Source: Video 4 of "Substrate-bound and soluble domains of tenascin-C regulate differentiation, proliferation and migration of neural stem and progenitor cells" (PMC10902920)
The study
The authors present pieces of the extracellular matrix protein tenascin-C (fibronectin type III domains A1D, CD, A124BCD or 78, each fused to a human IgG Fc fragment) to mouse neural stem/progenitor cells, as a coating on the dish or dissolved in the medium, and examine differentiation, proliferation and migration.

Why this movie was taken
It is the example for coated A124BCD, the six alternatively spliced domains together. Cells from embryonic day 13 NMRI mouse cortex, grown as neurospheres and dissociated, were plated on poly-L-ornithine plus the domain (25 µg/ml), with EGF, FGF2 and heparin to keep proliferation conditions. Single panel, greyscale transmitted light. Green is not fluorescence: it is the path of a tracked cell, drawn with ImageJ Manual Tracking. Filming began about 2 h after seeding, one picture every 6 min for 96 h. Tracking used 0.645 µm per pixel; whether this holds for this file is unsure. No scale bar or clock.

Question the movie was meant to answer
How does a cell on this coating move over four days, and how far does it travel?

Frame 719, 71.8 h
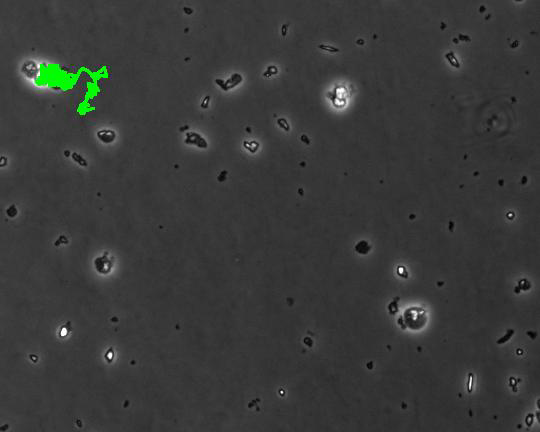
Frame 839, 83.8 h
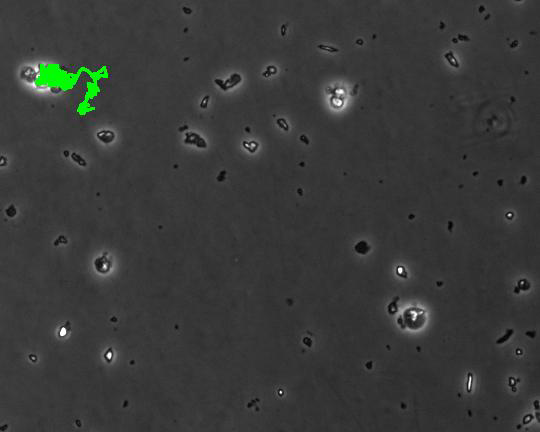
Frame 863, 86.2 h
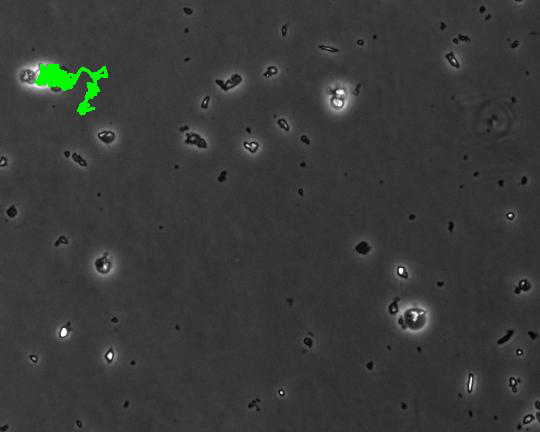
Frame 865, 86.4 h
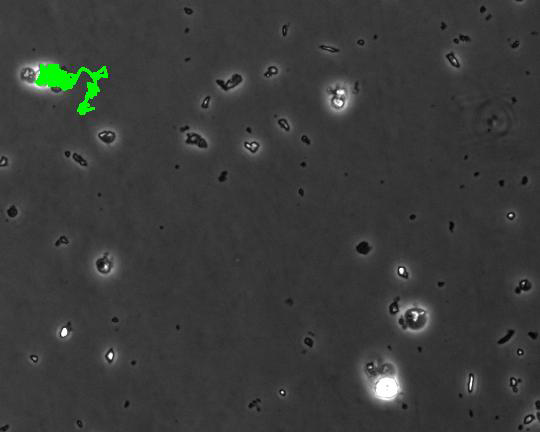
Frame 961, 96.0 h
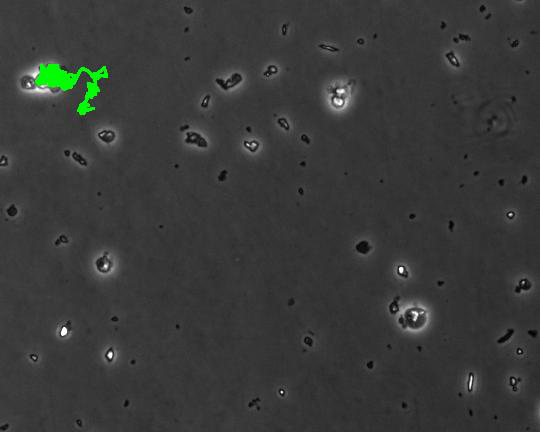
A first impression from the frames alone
A large bright mobile group survives outside the view, so the tracked lineage may not represent the well. Seen: a very bright group larger than a single cell of this field appears inside it at 86.4 h, returns to the lower edge several times to 90.6 h, and a halo lies at the right edge afterwards. It revisits one region rather than simply passing through. Background from the notes: other example videos show long tracks once the tracked cell belongs to a bright, growing cluster. Inference: this may be the same kind of proliferating, mobile cluster on A124BCD, just not the one tracked. If so, the apparent contrast between coatings could be selection of the field and cell. It may equally be a loose clump swirling in the medium.

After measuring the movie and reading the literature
A roving cell clump visits the frame edge
Late in the film one bright, tumbling clump of cells darts in and out at the lower edge; bright clumps also cross or sit at the frame edge in all five other films opened, and because the paper averaged every starting cell, this visitor does not by itself explain the differences between coatings.

What cannot be shown comes first. Whether the visitor is alive, dividing or descended from cells of this field is untested, and its own propulsion is inferred.

Late in the film of progenitors on coated A124BCD, one bright clump comes in from below. Its body is seen in 9 decoded frames between 861 and 905, but wholly inside in only two. The stage is steady within 0.9 px, so the visits are real.

The first reader's description needs two corrections. The clump is not a large sphere: its bright core is 711-808 px2, like the bright pair roaming this film at 19-25 h, while clusters reach 2,914 px2 in the coated control and 30,403 px2 on coated 78. The rest is dark and lobed, by its look dead material. And the later halo at the right edge is not the clump returning: both are present at frame 905 and the halo does not move.

Is the movement its own? Two steps, about 40 and 187 um/h, fall within the range of four of six resident bright bodies measured (medians 39-61, maxima 172-290 um/h); the other two barely move (8.3 and 6.6). Other small objects did not drift in during the nine visit frames (0 in seven, 1 in two), but little suspended material was left to reveal a flow, so this test is weak. The clump displaced fixed debris in one corner, yet 10 of 12 objects under its footprint stayed put. I favour its own movement at about 60% over passive drift at about 33%.

Bright bodies cut by the frame edge occur in all five other films opened, in 12-63% of sampled frames, so this is not peculiar to A124BCD. In the control some roam and carry dark cells.

The wider inference, that choosing one field or cell made the contrast between coatings, does not hold for the published numbers. Every first-frame cell in fifteen films per condition was tracked, 223 on coated A124BCD, whose mean equals control, 259.3 against 250.9 um/day; 78 is higher at 408. Divisions on coated A124BCD are plotted at about 57% of control without significance marks. Entering clumps are uncounted by rule; whether that biases anything is untested.

Nearest known is PMC3367915, which describes spontaneous neurosphere locomotion and fusion. PMC2858025 covers errors of choosing representative cells. The finding is real but ordinary; neighbouring fields and a viability stain would settle the rest.

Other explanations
1. Passive loose clump nudged or swirled by the medium: about 33%. For: jumps, tumbling, 10 of 12 debris objects undisturbed. Against: no accompanying drift (weak test), one corner contact that displaced debris, movement in both directions.
2. Large growing sphere like those on coated 78: about 5%. Against: pair-sized core, no growth seen.
3. Stage jump, focus fault or spliced frame: under 1%.
4. Contrast between coatings made by choice of example field or cell: not supported for the plotted data. The example film alone still cannot stand for the well.
5. Clumps that enter are never counted and those that leave are cut short: the rule is stated; any bias is untested.

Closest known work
Nearest: PMC3367915 (opened), optical-trap study of neural progenitor aggregation; it states, citing earlier time-lapse work, that neurospheres locomote spontaneously and fuse, and that adhesion is practically irreversible. Same: mobile, sticky progenitor clumps. Different: no tenascin-C coating, no migration assay. What is left as new: only this single visit and one displaced piece of corner debris.
PMC2858025 (opened): manually choosing 'representative' cancer cells overestimates migration. Same concern; here all first-frame cells were tracked.
PMC9013340 (opened): Tnc and adult neural progenitors, Manual Tracking; proliferating cells barely moved. No roaming clumps in the passages read.
PMC10557225 (abstract opening only; not opened): motile gliocytes and ganglia in enteric neurosphere cultures.

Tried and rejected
Difference from a long-run median was swamped by focus flicker; replaced by a local reference. Halo as the group itself: rejected, both present at frame 905. Stage or focus artefact: rejected. Large growing sphere: core is pair-sized, while the same threshold finds big spheres on 78. General debris sweeping: rejected, 10 of 12 objects stayed. Descent from the bright pair last touching the right edge near 26 h: untestable, a 60 h gap. Length of the green track: not measured, it overlaps itself.

